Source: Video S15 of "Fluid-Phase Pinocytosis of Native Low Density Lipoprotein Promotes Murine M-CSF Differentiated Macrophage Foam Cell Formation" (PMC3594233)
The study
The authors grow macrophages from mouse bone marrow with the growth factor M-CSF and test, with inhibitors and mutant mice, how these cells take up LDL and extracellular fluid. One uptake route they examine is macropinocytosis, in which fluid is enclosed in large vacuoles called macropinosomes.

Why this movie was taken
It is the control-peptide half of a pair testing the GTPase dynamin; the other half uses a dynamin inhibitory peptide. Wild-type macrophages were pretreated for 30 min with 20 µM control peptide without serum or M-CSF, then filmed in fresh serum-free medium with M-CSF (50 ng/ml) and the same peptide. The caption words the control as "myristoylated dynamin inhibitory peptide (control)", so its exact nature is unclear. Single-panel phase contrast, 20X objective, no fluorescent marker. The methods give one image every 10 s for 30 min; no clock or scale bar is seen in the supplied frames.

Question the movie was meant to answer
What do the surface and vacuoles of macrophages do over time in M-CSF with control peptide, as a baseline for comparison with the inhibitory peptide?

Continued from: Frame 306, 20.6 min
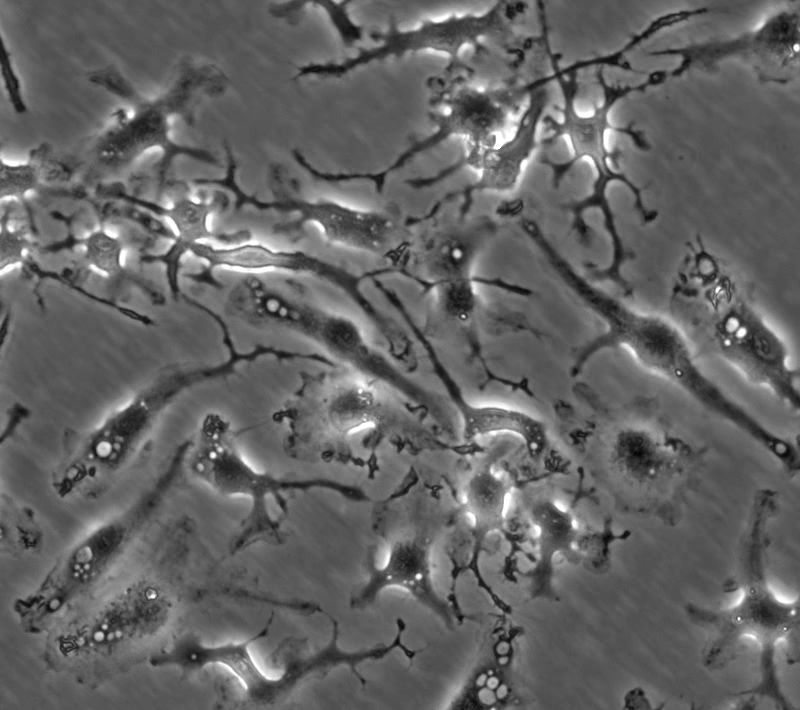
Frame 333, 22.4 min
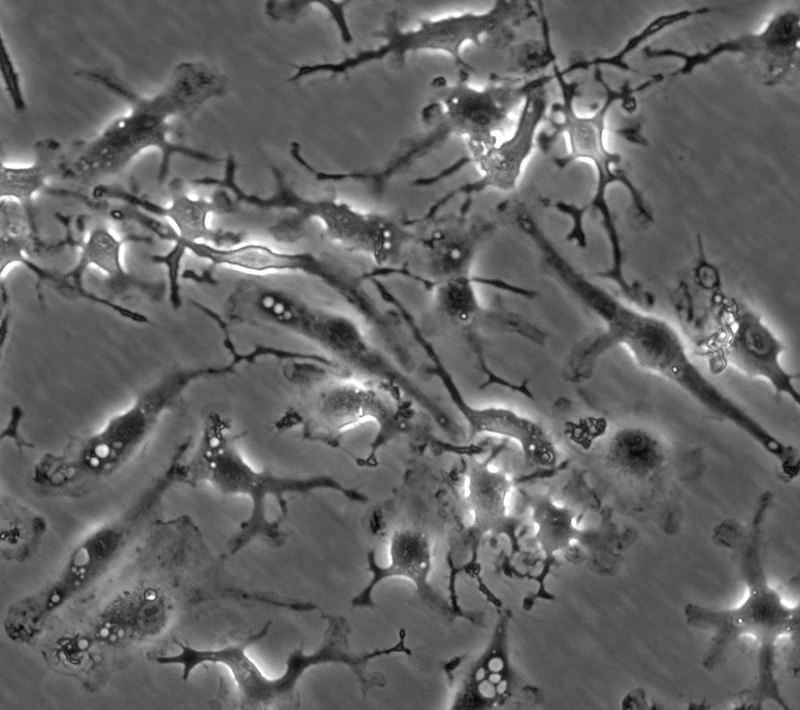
The macrophages are finishing another set of bouts. The bottom-edge cell's two fresh vacuoles join in a figure-of-eight and become one large vacuole by about 21.0 min, which moves back to the older cluster by about 22.1 min as the tip narrows; new vacuoles at the tip probably fuse readily, while those in the cluster stay separate. The long central spindle cell likewise replaces small vacuoles at its tip with one pale vacuole by 21.4 min, which brightens and draws up beside its older ones. In the elongated cell just above it, crumpled membrane at one end gives way to a row of small bright vacuoles by 22.1 min, so a single ruffle probably sealed at several points. The central cell with the long beaded process compacts its tip ruffle into a rounded, ring-like compartment by 22.4 min, though whether it is sealed is unclear.

Elsewhere, membrane is still folding. The spread cell at right grows a compact crumpled mass at one margin from about 21.4 min. The right-edge cell piles bright, coiled folds beside its vacuole pair, which is no longer distinct. The haloed cell draws in much of its wide lamella without a clear large vacuole, suggesting low yield. A side branch of the smooth spindle cell widens into a thin lamella, so processes that were quiet can also spread.

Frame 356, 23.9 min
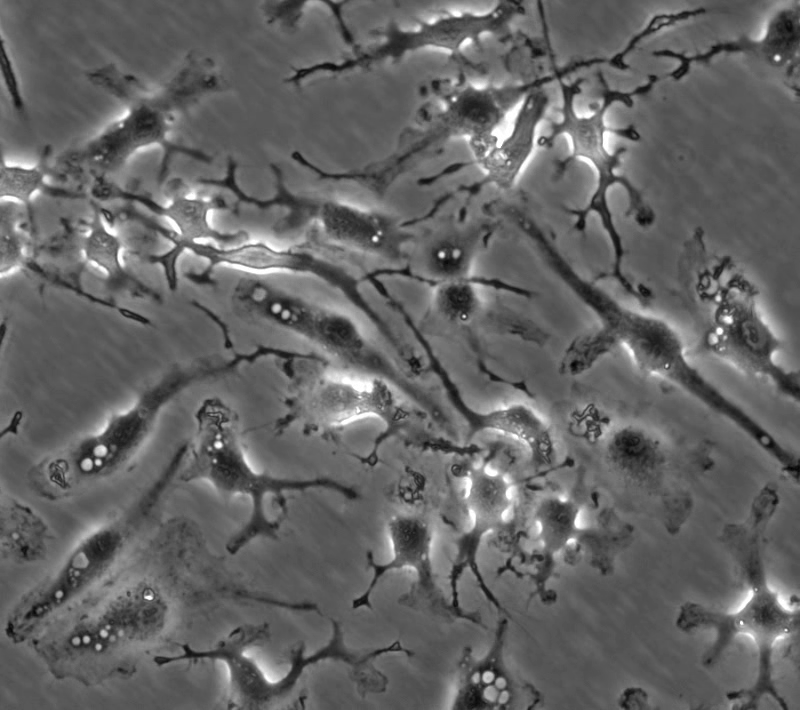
The macrophages are converting several tip ruffles into vacuoles at nearly the same time. In the curved spindle cell, tip folds become an oval compartment by 22.7 min, which rounds and reaches the older vacuoles by about 23.4 min; a new ruffle follows by 23.7 min. Refilling therefore starts within seconds of inward transport. The long central spindle cell gains a pale vacuole where its tip folded, and ring-like folds in the lowest of the lower-left cells resolve into round vacuoles. The right-edge cell's coils partly become round vacuoles near the body, while outer folds remain.

The beaded-process cell's ring breaks into irregular folds and small vacuoles, so it probably was not one large sealed macropinosome. The smooth spindle cell's side-branch lamella now crumples, extending ruffling to a previously quiet process. The crumpled mass beside the spread cell at right persists without clear closure. Above centre, a small vacuole settles beside another near a cell body without visible fusion.

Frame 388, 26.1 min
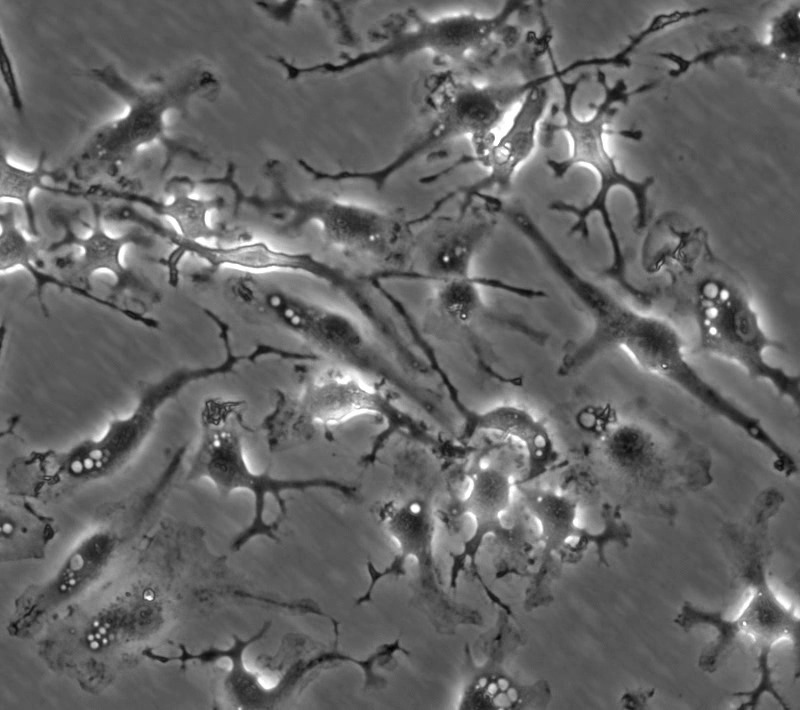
The macrophages are closing several long-open ruffles, so slow folding can still end in uptake. In the beaded-process cell, the irregular tip folds draw back into a ring by 24.3 min and leave round, bright vacuoles by about 25.5 min; the failed ring was therefore followed by a productive attempt at the same place. The crumpled mass beside the spread cell at right contracts into a compact cluster with a round vacuole by about 25.5 min, then raises fresh folds by 26.1 min. The narrow-necked cell below centre, now branched, is cleaner still: its folds move against the body, and one bright vacuole lies inside by about 25.4 min, fitting closure followed by inward transport. These folds lie on the opposite side of the body from its early bouts, so a macrophage can move its site of uptake within half an hour.

The right-edge cell gathers round vacuoles near its body while opening a broad, folded lamella beyond them. In contrast, the smooth spindle cell's side branch thins back to a narrow process without an obvious vacuole, so its ruffle probably collapsed unsealed. The long central spindle's pale vacuole persists, becoming smaller and brighter as it draws toward the older pair, which fits fluid loss during inward transport.

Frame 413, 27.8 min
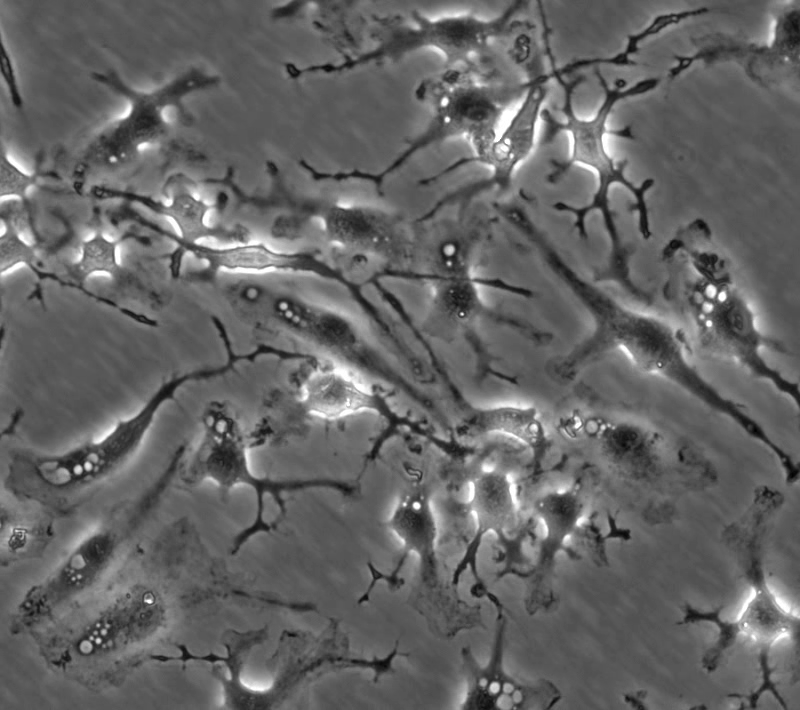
The macrophages are still completing whole uptake bouts near the end of filming, with no sign of slowing under control peptide. In the lowest of the lower-left cells, a ruffle raised at the tip by 26.6 min contracts into a ring by 27.2 min and becomes a round vacuole by 27.5 min, which then lies beside the older cluster. The curved spindle cell's tip folds similarly give way to a large oval compartment as the tip flattens, and the long central spindle cell leaves a new vacuole where its folds were. Above centre, folds beside the paired vacuoles disappear as a larger bright one appears by 27.5 min, fitting closure or fusion.

Closure is less certain elsewhere. The right-edge cell's broad lamella coils and sweeps toward its vacuoles, consistent with rearward actin flow, but ends as dark folds. The spread cell at right keeps its round vacuole while bright slits that may still be open form just outside it, and the narrow-necked cell also ends with a coiled slit beyond its bright vacuole.

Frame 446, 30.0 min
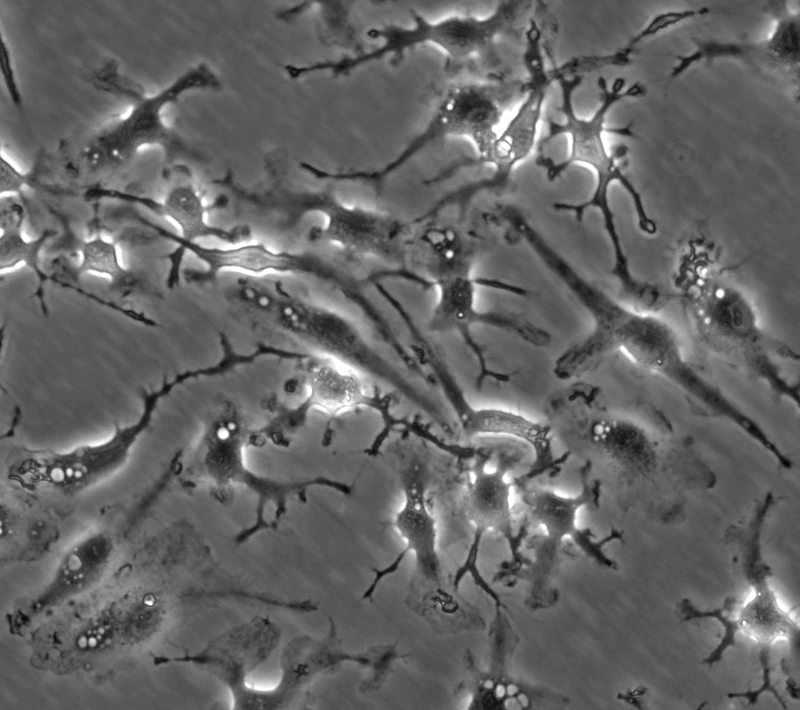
The macrophages end the recording still forming macropinosomes and starting new ruffles, so uptake under M-CSF and control peptide shows no obvious decline. In the spread cell at right, the slits draw into one bright fold over its existing round vacuole by 28.9 min; by 29.3 min that fold has shrunk away, the same vacuole lies against the body with at most a small new one beside it, and new folds rise on fresh lamella by 30.0 min. The bout thus probably enclosed little. In the branched cell beside the curved spindle cell, pale compartments become one bright vacuole by 28.5 min, probably by fusion and fluid loss.

The narrow-necked cell's folds shrink to a small dark ring and vanish by about 29.8 min, leaving only a string of small vacuoles outside its older bright one, another low-yield bout. The curved spindle cell's large oval compartment shrinks as its tip refolds. The right-edge cell's folds sweep over its vacuole cluster, and only two or three vacuoles remain distinct, through fusion, shrinkage or concealment. The cell above centre ends with ring-like folds beside its vacuoles, still unresolved. This supplies the baseline, but dynamin's role needs the paired movie, and LDL itself is not visible here.

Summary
Macrophages in M-CSF repeatedly turn surface ruffles into fluid-filled vacuoles. From other work, M-CSF receptor signalling through PI3-kinase and Rac drives actin to raise these ruffles, which can seal as macropinosomes (PMC4310286). Here, some cells already held vacuoles at 0.0 min, and new ones followed ruffles within about a minute by 1.5 min. Fast closures took about a minute from compact fold to transported vacuole (bottom-edge cell, 14.6–15.6 min); many early cycles took two to four minutes from first fold. The slowest followed, the narrow-necked cell, began folding its lamella margin at about 5.2 min and held a round vacuole at 10.4 min. Several small vacuoles often gave way to one larger one, probably by fusion (5.7–6.9, 9.4–9.7, 20.6–21.0 min). Vacuoles moved inward and many shrank and brightened: the curved spindle cell's main vacuole lost about half its outline area between 6.1 and 10.6 min, which fits fluid loss. The same tips spread and ruffled again. Some ruffles ended without a clear large vacuole (haloed cell, 17–22 min; smooth spindle's side branch, 22–26 min). Bouts were unsynchronised between cells, and overall cell-surface activity stayed level to 30.0 min.

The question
As a baseline, the movie answers clearly in description: with M-CSF and control peptide, macrophages ruffle, form vacuoles, merge and shrink them, and ruffle again throughout. The clearest evidence is the bottom-edge cell (6.2–8.9, 14.6–15.8, 20.0–22.1 min), the curved spindle cell (17.8–19.0, 22.7–23.7 min) and the narrow-necked cell (24.0–25.5 min). It answers the wider problem only partly. Phase contrast shows neither sealing nor LDL entry, vacuoles were not reliably counted, and this movie has no M-CSF-free condition; sampled frames of the study's M-CSF-withdrawal movie show few large vacuoles, which fits dependence on M-CSF. Dynamin's role cannot be judged from this movie alone; the paired inhibitory-peptide field is much more crowded, so a fair comparison needs counts per cell. The control peptide's exact nature is unclear.

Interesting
1. Uptake and migration may share one pole, but the pole can move. The curved spindle cell advances toward its ruffling tip over 30 min, with new vacuoles gathering behind it, whereas the narrow-necked cell takes up fluid on one side early (10.4, 14.6 min) and on the opposite side later (25.4 min). A common PI3-kinase/Rac front could drive both. Moderately sure of the association, unsure of the cause. Test: track cell movement alongside a PIP3 probe and fluorescent dextran.

2. Contact does not ensure fusion. In the bottom-edge cell, two fresh tip vacuoles merge within about half a minute (20.6–21.0 min), yet vacuoles packed in the older cluster stay separate (14.6, 22.4, 30.0 min); the lower-left pair merges only after minutes in contact (by 6.3 min). Macropinosome age or Rab identity may control merging. Fairly sure of the difference. Test: image Rab5, Rab7 and a membrane marker, with sequential dextran pulses.

3. Cells differ greatly in uptake. The stellate cell at upper right stays branched without obvious large vacuoles, and the smooth spindle cell's side branch ruffles without apparent yield. Differences in M-CSF receptor level, adhesion or maturation could explain this. Sure of the contrast in visible vacuoles, but smaller ones may be missed. Test: measure dextran uptake, CSF1R and phospho-Akt in the same cells.

